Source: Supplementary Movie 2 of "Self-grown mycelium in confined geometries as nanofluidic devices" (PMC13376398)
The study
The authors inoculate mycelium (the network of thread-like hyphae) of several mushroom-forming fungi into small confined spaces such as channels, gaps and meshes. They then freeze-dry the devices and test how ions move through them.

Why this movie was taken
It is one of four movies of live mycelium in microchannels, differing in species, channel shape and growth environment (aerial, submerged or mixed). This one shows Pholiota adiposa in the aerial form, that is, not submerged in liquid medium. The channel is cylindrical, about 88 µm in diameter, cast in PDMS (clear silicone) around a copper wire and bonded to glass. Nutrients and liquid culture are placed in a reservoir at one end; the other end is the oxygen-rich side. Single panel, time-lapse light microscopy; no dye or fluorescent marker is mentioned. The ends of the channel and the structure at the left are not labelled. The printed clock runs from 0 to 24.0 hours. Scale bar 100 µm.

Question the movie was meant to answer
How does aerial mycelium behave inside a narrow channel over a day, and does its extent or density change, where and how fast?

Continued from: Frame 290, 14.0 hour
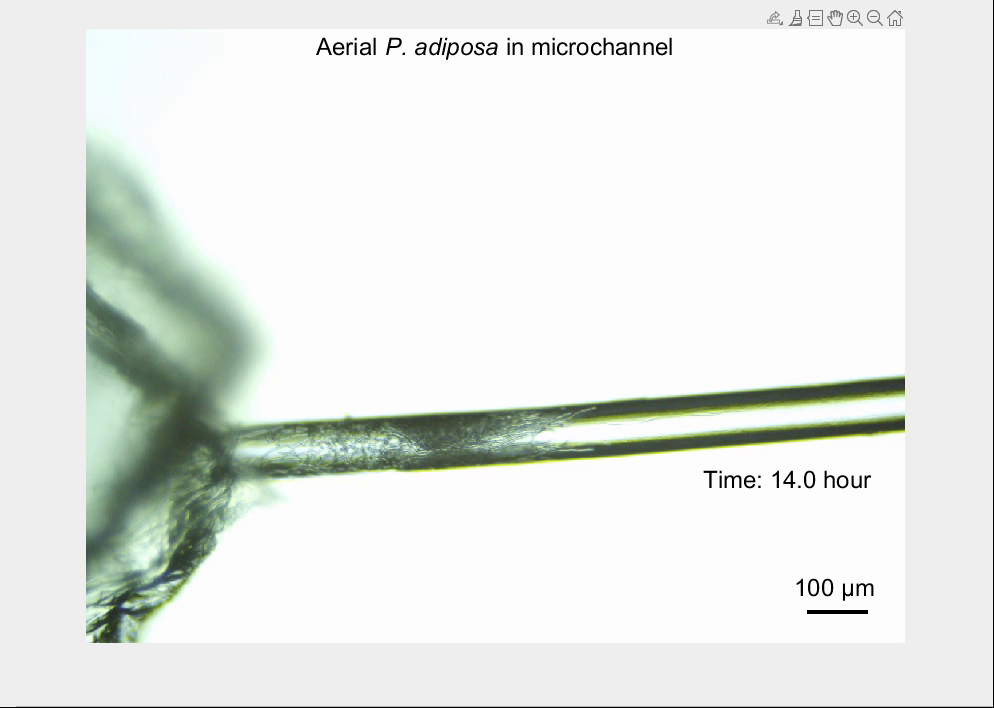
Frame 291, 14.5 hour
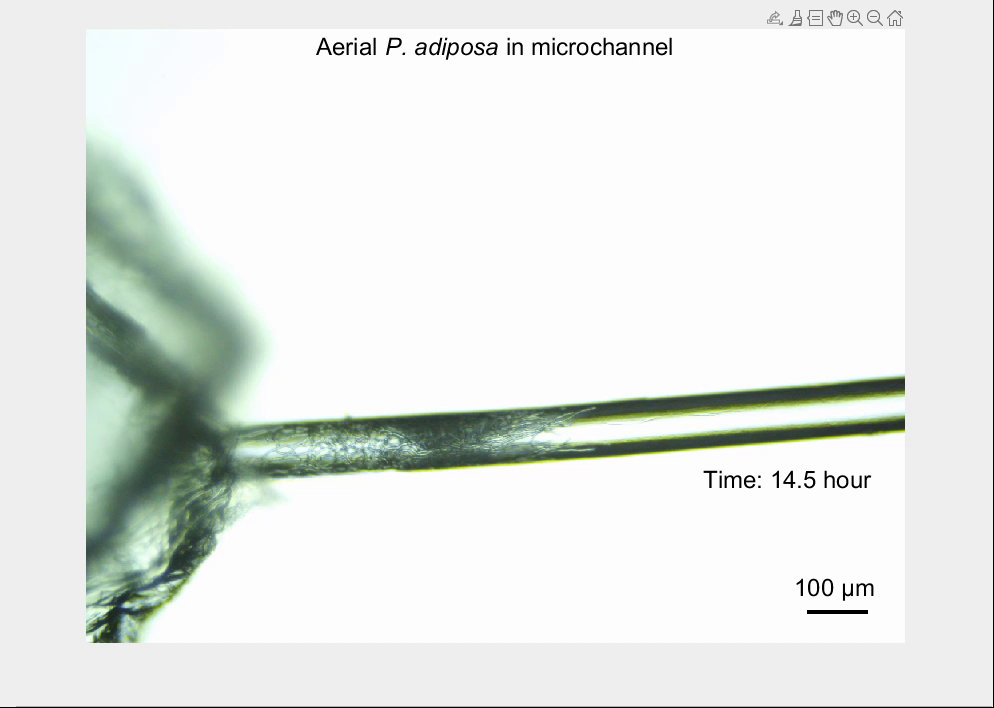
The mycelium barely changes over this half hour. The leader along the wall opposite the curving hypha gains about 1 µm. Its recent rate of 5–6 µm per hour predicts only about 3 µm, so this neither confirms nor rules out continued slow growth. The curving hypha's tip holds. The dark stretch widens by a few micrometres on both sides, continuing the slow filling.

Behind the fan, the curved bundle of old hyphae keeps its path. Hyphae on its mouth side seem to stand out more, but the camera's colour balance shifts across the whole image in this interval, so that says nothing about moisture.

The space among the hyphae ahead probably stays air-filled. In other mushroom-forming fungi, aerial hyphae are coated with hydrophobins, small proteins that assemble between wall and air and make the hyphae water-repellent (PMC5445765). A similar coat here could keep liquid from flooding forward, with water reaching the tips mainly through the hyphae. Neither a coating nor flow is visible.

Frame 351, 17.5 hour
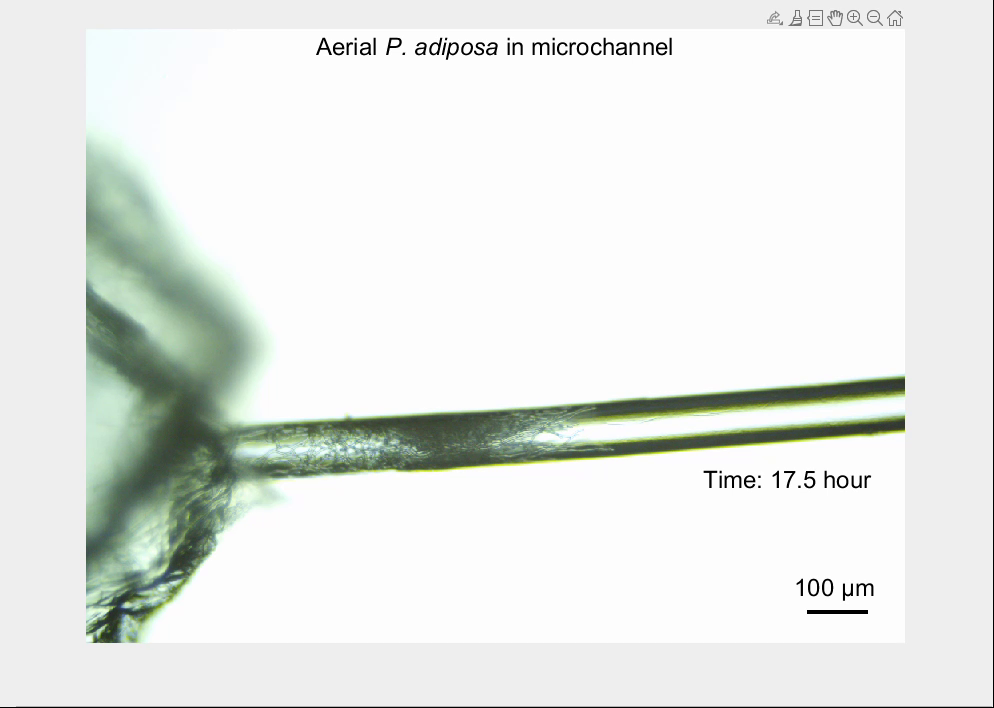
The mycelium is extending again along one wall and into the middle of the bore. The leader opposite the curving hypha gains about 20 µm by 17.0 hours, or 8–9 µm per hour, so its tip is getting more water, membrane and wall material than before. In the last hour a bright point appears just ahead of it, where the end of the faint edge hypha bends toward it, and by 17.5 hours the leader and the point have met. This probably brings two hyphae into contact; whether they fuse cannot be seen. The curving hypha has not moved since about 10 hours.

In the mid-bore, two new hyphae approach from opposite sides and cross about 540 µm from the mouth, closing off a bright open pocket behind them. One tip now grows on into open bore.

Behind the pocket, the dark stretch spreads both ways. Its forward edge advances about 25 µm, and its mouthward edge moves about 30 µm toward the mouth, past the curved bundle that had marked it. Its centre now passes no measurable light. A two-way spread from the densest hyphae favours branching there over liquid creeping in from the reservoir, although films on the hyphae could add to it.

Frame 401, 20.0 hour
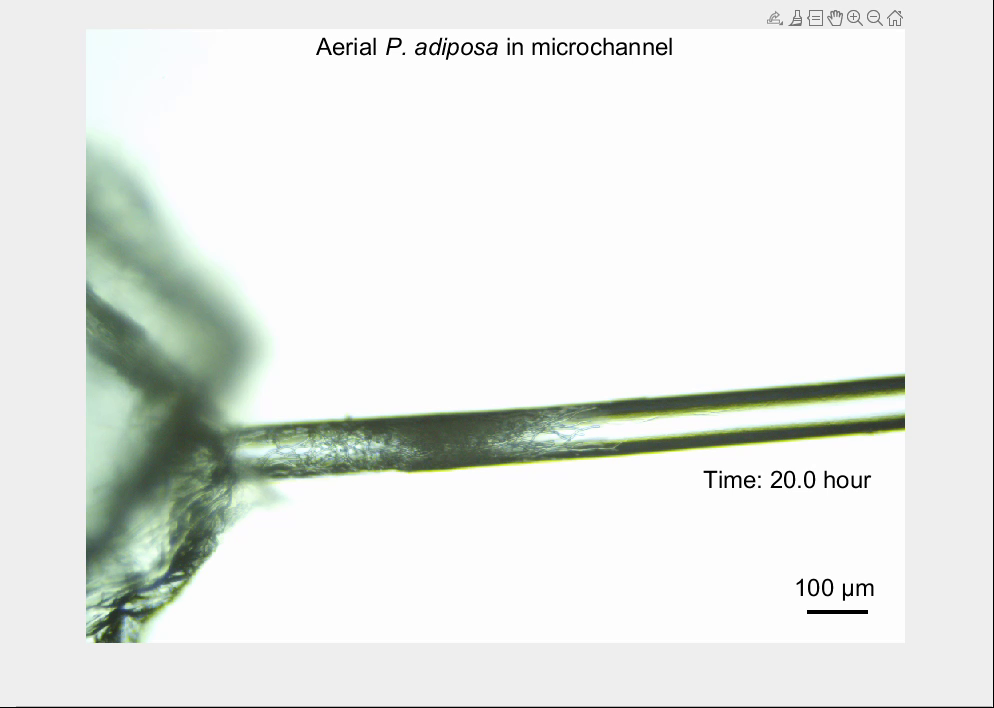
The mycelium pushes into the open bore from new tips. Where the wall leader met the end of the faint edge hypha, a fork appears by 18.5–19 hours. One prong stays put, while the other, probably a new side branch, turns toward the middle of the bore and grows about 17 µm by 20.0 hours, or about 12 µm per hour. In another fungus growing in microchannels, pauses in tip growth usually accompanied branching (PMC7481688), and here too the old tip stops as the branch starts.

In the mid-bore, a hypha beyond the bright pocket extends about 25 µm, near 10 µm per hour, with several loosely curved neighbours. Supply can evidently still support nearly the early rate here. The pocket itself stays mostly open. The curving hypha remains stalled, so growth passes from one tip to another.

The wall's dark band has lightened mainly in the strip between the leader and the edge hypha, as a thin liquid film held between two neighbouring hyphae would do, though no film edge is resolved. The dark stretch behind spreads about 20 µm toward both the mouth and the front, which fits further branching among dense hyphae.

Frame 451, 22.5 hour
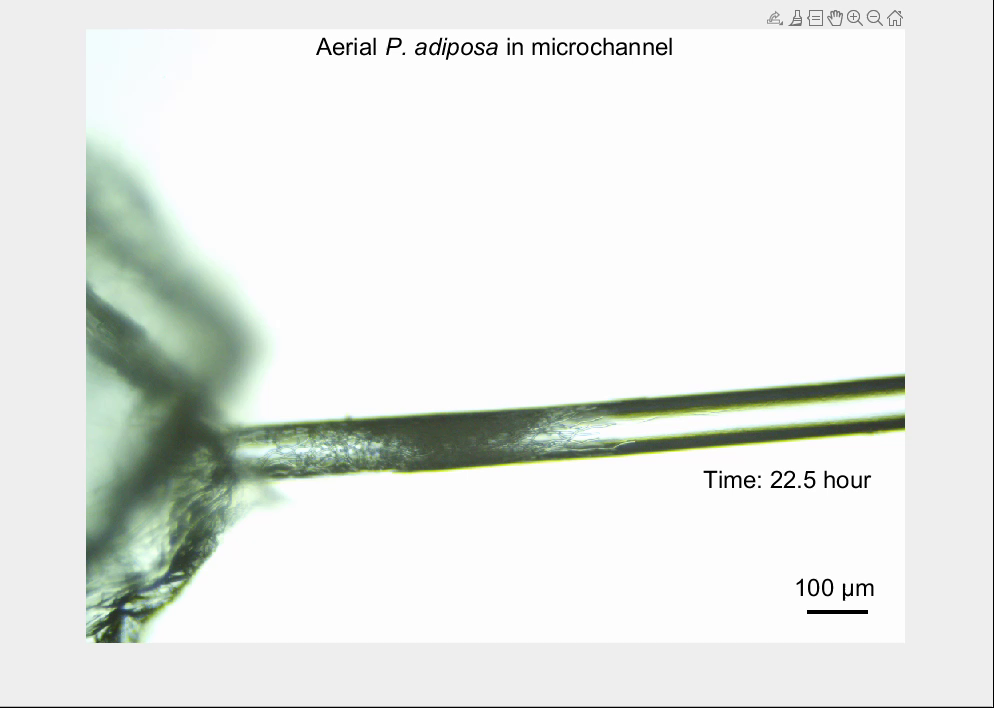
The mycelium packs its dense stretch while its newest tips keep reaching. The nearly opaque part of the dark zone spreads about 45 µm toward the front, over fan that was still resolvable at 20.0 hours, and about 15 µm toward the mouth. Branches and followers are probably packing this air-filled stretch, with each added wall–air surface scattering more light. In the companion submerged movie, a dense mat of the same species in liquid stays translucent, which supports air between hyphae as the reason for the opacity. A gradual spread in both directions favours growth, although shifting films could contribute.

The branch that arose beside the wall leader's old tip gains about 25 µm, or 10 µm per hour, and arches along the inner edge of the wall's dark band. The old tip does not move, so this hypha's reach now depends on the branch.

The leading mid-bore tip gains about 28 µm, or 11 µm per hour, keeping pace with the branch. Finer hyphae also begin to close the bright pocket behind it. The curving hypha shows no gain, and other tips along its wall have now passed it.

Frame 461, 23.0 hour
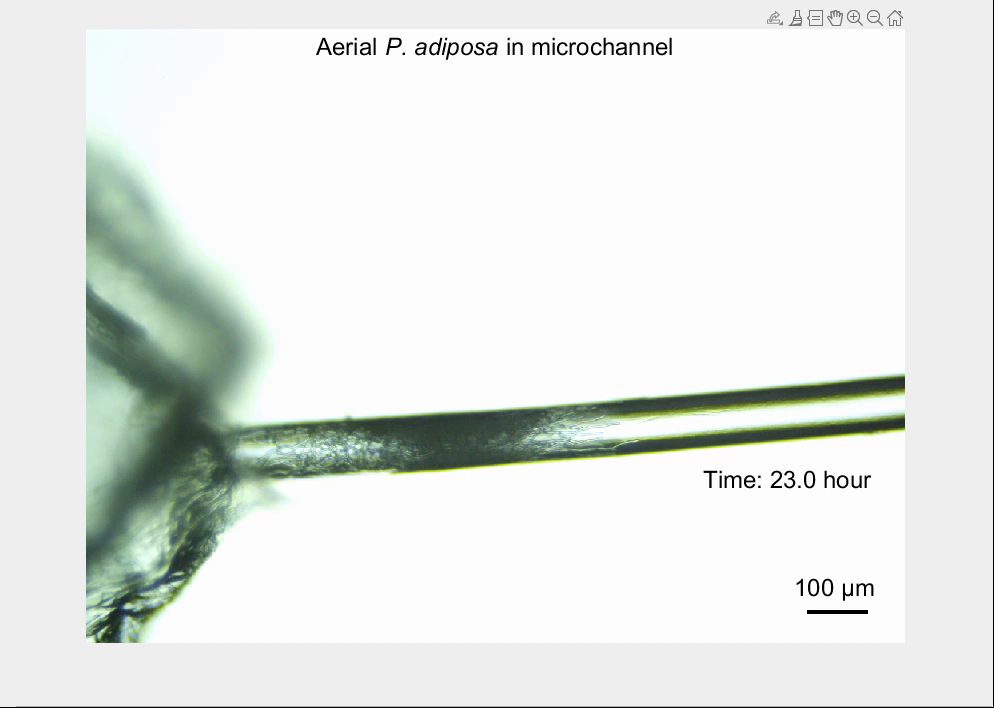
The mycelium keeps reaching and packing at the same slow pace. In half an hour the branch beside the old wall leader gains about 5 µm and the leading mid-bore tip about 6–7 µm. Both match their recent 10–13 µm per hour, so neither has paused. The curving hypha still shows no extension.

The nearly opaque stretch widens by about 4–5 µm on each side, continuing its two-way spread. Along the leader's wall, its mouthward edge also creeps back toward the mouth. Added branches at both margins of the dense zone would explain this, because hyphae there already have supply behind them and open air between them. A change in the amount of liquid held among the hyphae could do the same, but it would have to act equally at both ends.

The whole image darkens and shifts in colour balance in this interval, so the zone's more even darkness is not itself evidence for added biomass; its spread is measured against open bore. The older network nearer the mouth keeps its paths.

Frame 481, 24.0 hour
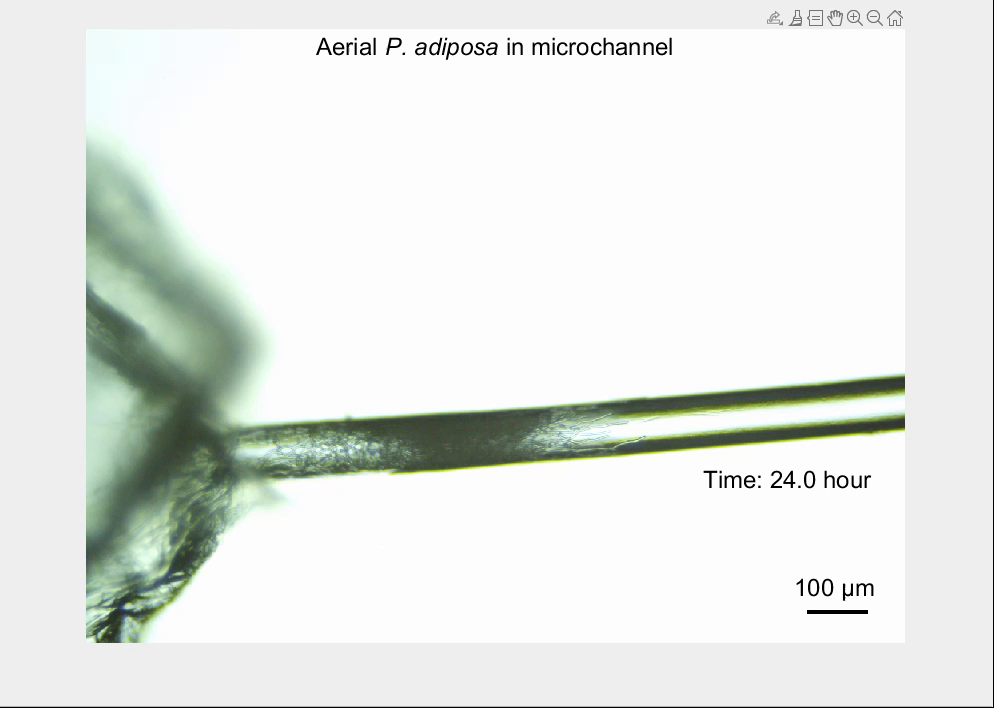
The mycelium is still growing at the end of the day, at its tips and in its dense stretch. In the last hour the branch along the wall opposite the curving hypha gains about 11 µm and the leading mid-bore tip about 15 µm, among the faster rates since morning. A tip on the curving hypha's wall gains about 10 µm, so three separate tips are extending together. The curving hypha itself stays stalled.

The nearly opaque zone spreads about 7 µm toward the front and about 15 µm toward the mouth, and the fan just ahead of it passes less light than an hour ago. Its forward boundary looks sharper where the dark zone overruns the fan. No clearing of the fan is left once the camera's return to normal exposure is allowed for, so there is no sign of a sudden wetting. The bright mid-bore pocket is now largely crossed by fine hyphae.

Over the day the farthest tip moves from about 500 to 670 µm from the mouth, roughly 175 µm, though different hyphae hold the lead at different times. The mycelium settles mostly where it already has neighbours and supply, leaving the channel beyond largely open. Opacity alone cannot measure its density.

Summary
Aerial *P. adiposa* colonises the channel by growth at hyphal tips and by new branches. Older hyphae probably carry water and nutrients to those tips, though no flow is visible. At 0 h a loose network holds the stretch nearest the mouth, with a leader reaching about 500 µm. By 0.5 h that leader buds a side branch, which curves across the bore. Until 6 h most leaders extend about 10–20 µm per hour while a fan of followers thickens behind them.

From 6 to 11.5 h filling outpaces reaching. One wall leader creeps at 2–3 µm per hour for most of this time, and the curving hypha stops by about 10 h, soon after its free end seems to settle on the wall. The wall leader speeds up after 12 h and meets the end of a fainter neighbour at 17.5 h. A new branch starts there by 19 h, and together with a mid-bore hypha it extends about 10–12 µm per hour to the end.

Behind the front, a dark patch about 330 µm from the mouth becomes an opaque plug that spreads toward both the mouth and the front, probably from added hyphae scattering light in air. At 24 h the farthest tip lies about 670 µm from the mouth, and the channel beyond remains mostly open.

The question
The movie answers this partly. Extent is clear: the farthest tip advances about 175 µm in a day, averaging 7 µm per hour, although different hyphae hold the lead. In the companion mixed aerial–submerged channel, the liquid front with hyphae behind it moves about 700 µm in 12 h, so this aerial growth is slow.

Where the mycelium fills is also clear. At the plug's centre the light passing falls from about 60% of open bore at 0 h to a quarter at 6 h and nearly none by 15 h. By 24 h the nearly opaque stretch spans roughly 245–470 µm.

How much density rises is not answered, because opacity saturates and single hyphae disappear within the plug. The cause of the slow, uneven advance is open, since humidity, oxygen and nutrients were not shown. This is one channel, so it cannot establish typical behaviour.

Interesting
1. Reach passes between tips: the curving hypha stops by 10 h, and the wall leader's own tip stops as a branch arises beside it at about 19 h. I am fairly sure of the sequence and unsure of its cause. Test it by tracking many tips with viability and vesicle dyes, and by cutting hyphae behind selected tips.

2. The plug spreads steadily both ways from one dense place, about 7–8 µm per hour on each side after 14 h. No liquid front like the companion movie's is seen, and a submerged mat of the same species stays translucent. Branching in air is the likelier cause; my confidence is moderate. Test it with wall-stained confocal imaging, dyed liquid and controlled humidity.

3. Several growing ends look blurred, then turn sharp and bend within half an hour while neighbours do not change, as at 6.0 and 8.5 h. Free aerial tips may be touching the wall and clinging to it. The wall band also lightens between neighbouring hyphae, perhaps from a liquid film held there, which would matter for ion transport before drying. My confidence is low. Test it with focal stacks, a surface-water dye and hydrophobin-deficient strains.

